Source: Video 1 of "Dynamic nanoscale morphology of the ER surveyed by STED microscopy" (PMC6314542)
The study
The authors use live-cell STED super-resolution microscopy (about 50 nm resolution in xy, about 600 nm in z) to examine the shape and movement of ER membranes in cultured mammalian cells, and test what reticulons, the luminal spacer Climp63 and microtubules do to them.

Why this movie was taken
It is part of the basic description of unperturbed ER. A living COS-7 cell expresses SNAP-KDEL, a marker filling the ER lumen, labelled with a silicon-rhodamine dye and shown in grayscale. Bright is ER lumen; signal is roughly proportional to the thickness of the lumen at each point, and dark is where there is little or no lumen. One panel shows a 4.8 × 1.2 µm region containing ER sheet, imaged at 70 ms per frame for 10 frames (printed clock 0.00 to 0.63 s). Scale bar 0.5 µm. Images are smoothed and bleach corrected for display.

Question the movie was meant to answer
Are small holes within an ER sheet stable or changing features over fractions of a second, in position and in presence?

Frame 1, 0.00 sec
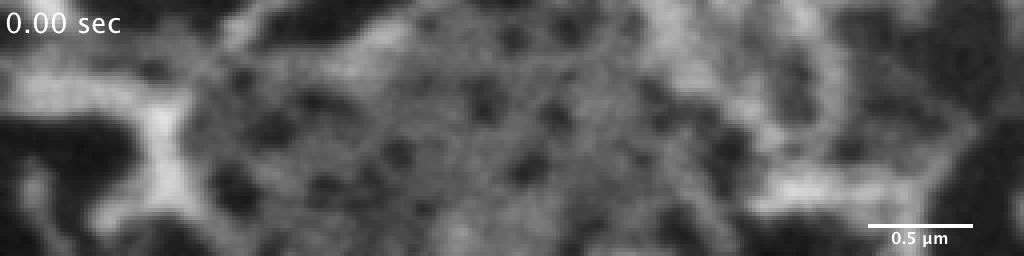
The endoplasmic reticulum (ER) is one continuous membrane enclosing a shared lumen, which SNAP-KDEL fills. It folds into flat sheets, two membranes held a fairly even distance apart by luminal spacers such as Climp63, and into tubules, whose high curvature reticulons stabilise. A hole in a sheet is where the upper and lower membranes join around a pore of cytosol, so its rim is curved like a tubule, and reticulons probably help stabilise it. Because membranes are fluid and constantly jostled by thermal and motor-driven forces, such pores could drift, close or open; sampling every 70 ms tests whether they do.

At the start, a sheet occupies the centre, its moderate, fairly even signal indicating a thin lumen of similar depth throughout. It is perforated by a dozen or more dark spots, mostly about 100–200 nm across, irregularly spaced and unequally dark. The darkest are probably true pores; fainter ones could be pores near the resolution limit or local thinning of the lumen. Brighter tubule-like elements border the sheet and meet at a junction on its left flank, as expected if their lumen is deeper, though overlapping ER within the 600 nm optical depth could add signal. One frame cannot yet show whether the holes persist.

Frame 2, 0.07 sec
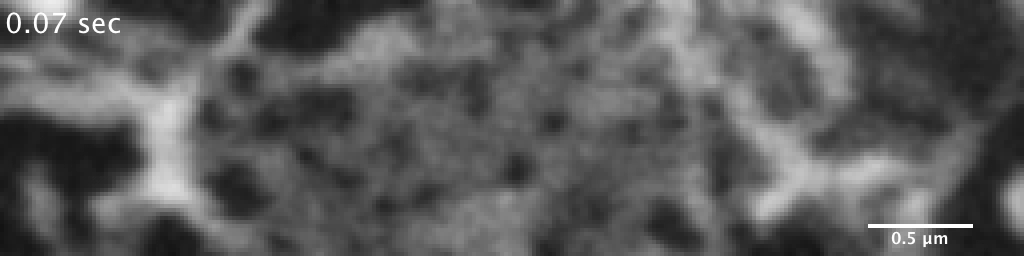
The sheet's holes are already being remodelled within 70 ms, and unequally. Several of the darkest, including the large one beside the left tubule junction and two near the sheet's centre, remain with shifts of no more than a few tens of nanometres, which supports reading them as real pores with stable rims. Others lose contrast, notably near the upper edge and just left of centre, while new or deeper dark patches appear elsewhere. These pores may be closing and opening, but the lumen could also be thinning and refilling, or noise could be altering the faintest spots; one interval cannot separate these.

The bordering tubules move more. On the right, a nearly straight element now bends into a Y-shaped junction, its middle displaced roughly 100 nm and more clearly continuous with the oblique tubule above. Thermal or cytoskeletal forces probably pushed an existing connection into this shape, since a dim link was already there; fusion need not be invoked. The left junction barely moves, so this is local rather than drift of the whole cell.

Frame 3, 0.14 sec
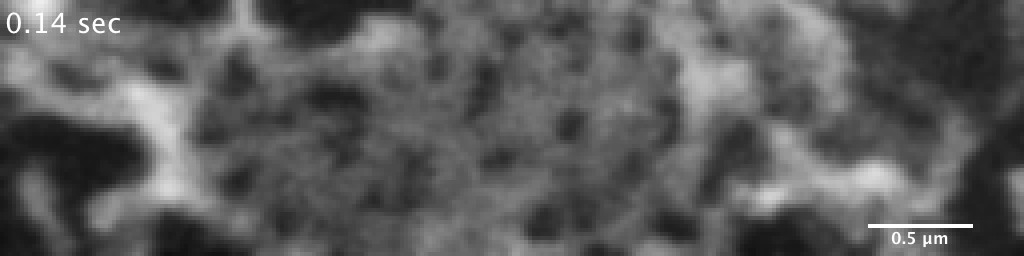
The sheet keeps remodelling, and even its most convincing pores prove labile. The large hole beside the left tubule junction, which I took for a pore with a stable rim, has shrunk within 70 ms from about 200 to 140 nm across, although it stays almost as dark. Its neighbour above persists. Near the centre, one dark hole remains about 80 nm from its previous position, while the other is paler and elongated, and a distinct dark patch now lies toward the lower edge. If these are the same pores, their rims move and change size within the sheet; lumen probably spreads into the space as a rim contracts, although local lumen-depth changes or replacement by a new pore remain possible.

On the right, the oblique tubule loses much of its signal between a brighter patch above and the junction arms below, and the adjoining gap widens. The tubule may have thinned or tilted out of focus; faint signal remains, so this does not establish fission.

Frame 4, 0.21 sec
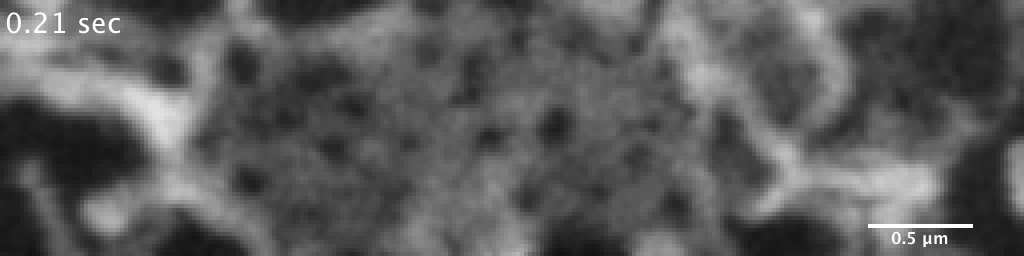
The sheet's pores now look less like fixed perforations and more like mobile ones, with some persisting while they wander. The darkest central hole deepens but lies about 75 nm from its last position, nearer the left junction, and its paler, elongated neighbour is replaced by a compact spot roughly 120 nm away, if it is the same pore. The left-flank holes shift by 40–70 nm in other directions, the lower one away from the junction and the upper one toward the sheet's upper edge. Because neighbouring holes move in different directions, whole-sheet drift is not the explanation. Farther left than the central holes, an elongated dark area gives way to smaller separate spots; a pore may have divided, or one closed as others opened.

On the right, the oblique tubule is again continuous with its junction, supporting transient thinning or tilting over fission. On the left, a tubule shifts about 50 nm into the gap above it, which narrows, while the lower part of the junction dims. Lumen may be redistributing there, but defocus could contribute.

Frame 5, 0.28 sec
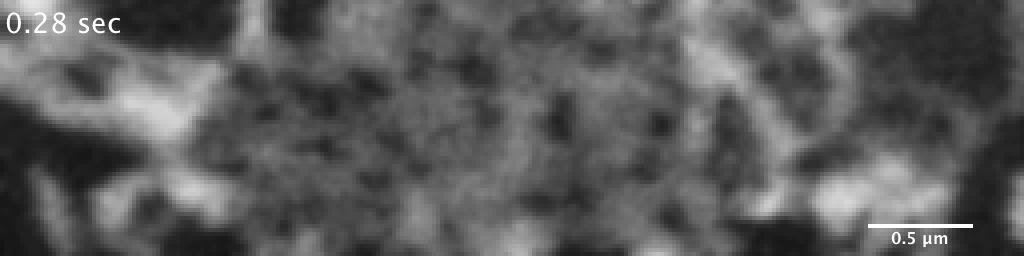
The sheet's pores keep changing shape, and few now look the same from one frame to the next. The darkest central hole persists as the best-tracked pore, shifted only about 50 nm but elongated, so its rim is deforming. The left-flank holes, which I described as moving less, are labile too: the upper one becomes small and faint, and the lower one nearly vanishes. Toward the right border, a weak spot has deepened into a distinct dark hole. Pores are probably closing and opening or widening, though local changes in lumen depth remain possible for the faint ones.

Beside the left junction, lumen signal fills most of the gap between tubules while a separate gap darkens farther left, leaving a broad wedge that resembles a small perforated sheet. Tubules may have moved together, or membrane may have spread between them. The neck below dims, as does the link between the right Y-junction and its brightened arm; thinning or tilting out of focus could explain both without fission.

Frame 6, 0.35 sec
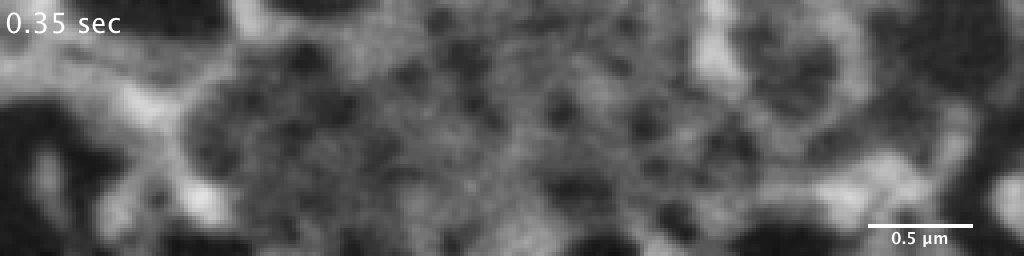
The sheet's pores keep moving and changing size independently. The best-tracked central pore is rounder again, within about 50 nm of its last position, so its elongation was reversible: its fluid rim probably deformed and relaxed. The hole toward the right border persists but shifts roughly 90 nm. Near the lower edge, two weaker dark patches about 150 nm apart give way to one broader, darker hole about 200 nm across that lies over and beside the inner of the two. Two pores may have joined, or one may have closed while the other widened; local lumen thinning is also possible.

On the left, lumen signal now fills most of the remaining gap in the wedge and spreads faintly along its lower margin. That gap was therefore short-lived, consistent with membrane spreading or tubules crowding together. The neck below brightens into a continuous link, favouring transient thinning or tilting over fission. On the right, the lower arm rejoins its bright neighbour, while the oblique tubule dims again along its middle, repeating its earlier reversible loss of signal.

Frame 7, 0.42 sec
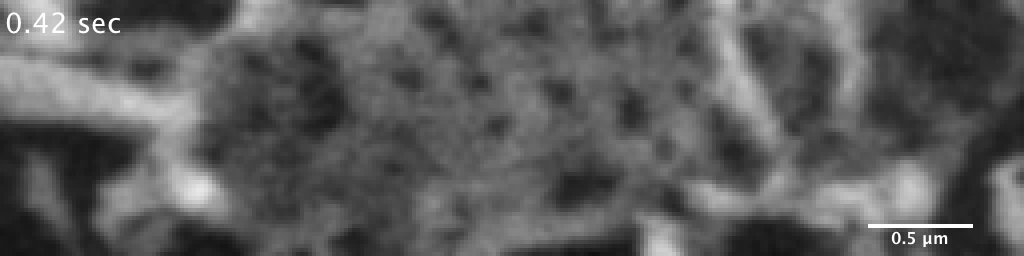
The sheet's pores keep shifting individually, but now also seem to join. The best-tracked central pore, if it is the same one, lies about 100 nm from its last position, the hole toward the right border a similar distance from its own, and the broad lower-edge hole stays almost in place, so it outlasts one frame. On the left flank, two separate dark spots give way to one elongated dark area. Their rims may have met and fused, but the intervening lumen could merely have thinned, since some signal remains there.

Left of the sheet, the wedge resolves into one thick, straight tubule-like element and a gap opens above it within 70 ms. That weakens my small-sheet reading and favours tubules moving together and apart, though brief membrane spreading is not excluded. Below, lumen signal fills most of the small gap between the neck and its lower branch. On the right, the oblique tubule runs straight and regains signal along most of its length, its second recovery, although its last stretch above the lower junction stays dim. This again fits reversible thinning or tilting rather than fission.

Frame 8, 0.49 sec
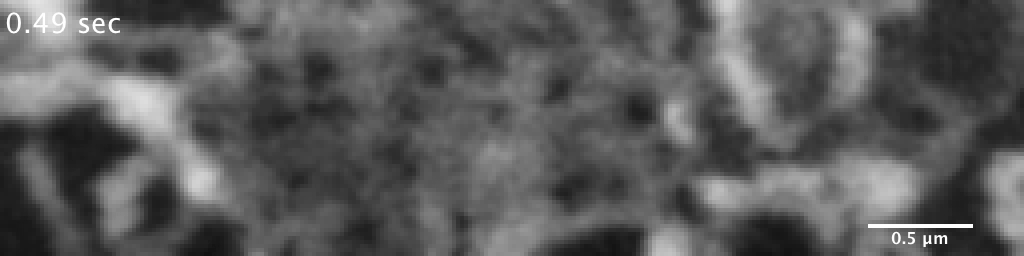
The sheet's pores remain independent and short-lived in different degrees. The best-tracked central pore stays within about 30 nm, while the hole toward the right border shifts only about 40 nm and is now the darkest, beside a new compact bright spot. The lumen there has probably swollen locally, or another ER element has come into the optical depth. The broad lower-edge hole shrinks, and a small hole between the centre and the left flank fades to a weak spot. On the left flank, the elongated dark area breaks up, leaving a compact spot at its upper end, so the joining I suggested was brief at most and may have been only lumen thinning.

Left of the sheet, the thick tubule bends into the neck and brightens, while the cytosolic gap between the neck and its lower branch reopens to about 200 nm. A faint link persists above it, so the branch probably swung aside or intervening membrane withdrew. On the right, the oblique tubule's link to the lower junction fades further, possibly by thinning, tilting or detachment.

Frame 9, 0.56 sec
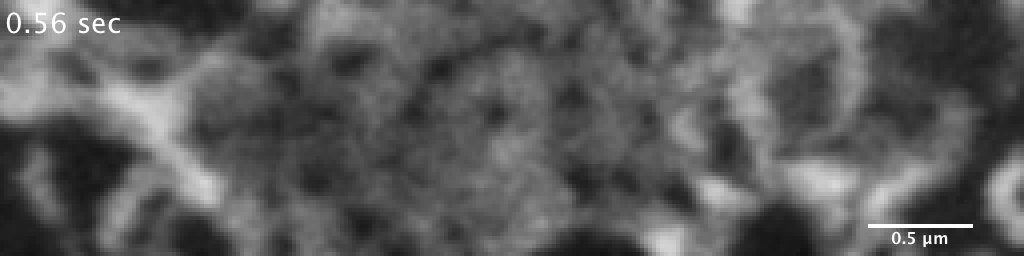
The sheet nearly loses one of its clearest pores: the hole toward the right border, darkest in the last frame, pales to a weak, narrow spot about 60 nm away as lumen signal spreads in. Its rim probably contracted, or the lumen around it thickened or overlapped other ER; the remaining spot means full closure is not shown, and the bright spot beside it persists. Between the centre and the left flank, a compact dark hole returns almost exactly where only a weak spot was left, so that pore may have narrowed and reopened rather than formed anew, or the lumen there may have briefly thickened. The best-tracked central pore is about 75 nm away, if it is the same one, and the lower-edge hole becomes more compact while a second spot beside it darkens. Pores thus differ in both position and lifetime.

On the left, the thick tubule resolves into a multi-armed junction, and its lower branch rejoins the neck more clearly, favouring swinging over detachment. On the right, the oblique tubule reconnects with the lower junction, arguing against lasting detachment, while the lower arm breaks into brighter segments, probably by uneven lumen filling or tilting.

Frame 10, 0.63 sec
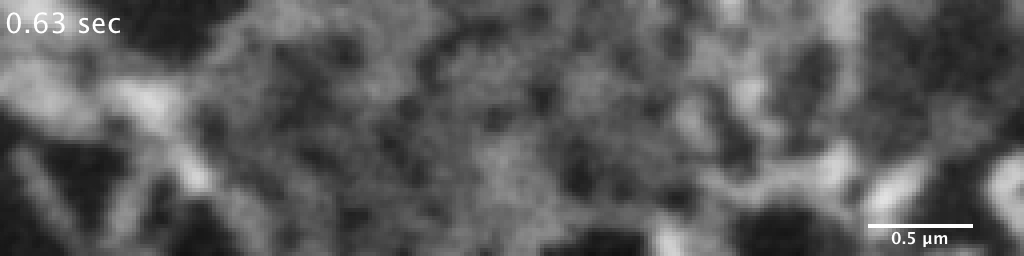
The sheet's pores are still shifting and changing in the last 70 ms, so few hold both place and contrast. The compact hole that had just returned stays nearly in place but pales, perhaps because its rim is contracting, while a distinct hole to its right lies about 140 nm from the nearest earlier one, the longest step so far for the central pore and so a doubtful match. The lower-edge hole keeps its place and lengthens into the sheet. Toward the right border, the weak spot persists about 50 nm away and darkens slightly, so that pore may have narrowed rather than closed.

On the left, the gap above the junction fills as cytosol advances from above, so the upper tubule probably moved down against it. Below, a curved tubule straightens. On the right, the lower arm's inner segments become continuous, fitting uneven filling or tilting rather than scission, but a dark gap still separates them from the outer bright segment, and the oblique tubule's lower end dims again.

Over 0.63 s, the holes vary in position and presence, as expected of fluid membrane whose rims are not fixed. At this sampling, the identity of individual pores remains uncertain, and the faintest may be lumen thinning or noise.

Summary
ER membrane is fluid and encloses one continuous lumen, marked here by SNAP-KDEL. A sheet is two closely apposed membranes, and each true hole is a cytosolic pore where they join around a curved rim, probably stabilised by reticulons; reticulon 4 has been found at such nanoholes (PMC10373298). At 0.00 s the sheet carried a dozen or more dark spots among brighter tubules. The large hole beside the left junction shrank from about 200 to 140 nm by 0.14 s, was still dark at 0.21 s, and was nearly gone by 0.28 s. A central hole could be followed, provisionally, to 0.56 s; it elongated at 0.28 s and rounded by 0.35 s. A hole near the right border deepened from a weak spot at 0.28 s, was darkest at 0.49 s and paled to a weak spot again at 0.56–0.63 s. A broad lower-edge hole formed by 0.35 s and then held its place. Meanwhile tubules shifted around the left junction, and the right oblique tubule repeatedly lost and regained signal.

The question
The holes are changing features, in both position and presence, within fractions of a second. The movie answers this clearly for the population and only partly for individual pores. The sheet's pattern correlates at about 0.5 between consecutive frames, 0.2 after 0.21 s and near zero after about 0.4 s. Comparing 0.00, 0.21 and 0.28 s shows the large left-flank hole shrinking away; 0.21, 0.49 and 0.56 s show the right-border hole deepening and paling. Neighbours move in different directions, which excludes simple drift. The central hole's frame-to-frame steps are about 25–100 nm until a doubtful last step of 140 nm. After 70 ms the nearest successor of a distinct hole is typically about 85 nm away, but after 0.21 s about 150 nm, close to the 170 nm expected by chance, so closure, opening and migration often cannot be distinguished. Faint spots may be lumen thinning or noise, and no membrane marker confirms each pore.

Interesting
Pore lifetimes seem unequal: the lower-edge hole keeps within about 70 nm for its last 0.28 s, while the left-flank hole disappears. Rim proteins might stabilise some pores, and reticulons and Climp63 are reported to contribute to nanohole formation (PMC6742417). Confidence is low to moderate, because identities may switch. Faster two-colour imaging of lumen and reticulon, with reticulon depletion, would test it.

The right oblique tubule dims and recovers repeatedly (dim at 0.14, 0.35 and 0.49 s, the recovery at 0.42 s being partial). Its lumen may transiently constrict, or it may tilt out of focus. I am fairly confident of the signal loss but not its cause. Simultaneous membrane and lumen imaging with better axial resolution would separate them: constriction should reduce lumen signal while membrane stays in focus.

A compact bright spot appears beside the right-border hole at 0.49 s, when the hole is darkest and just before it pales, and stays nearby to 0.63 s. Local lumen swelling might accompany pore narrowing, but overlapping ER is equally possible and this is one event. Aligning many such events in time, with Climp63 perturbed, would show whether swelling recurs and depends on luminal spacing.

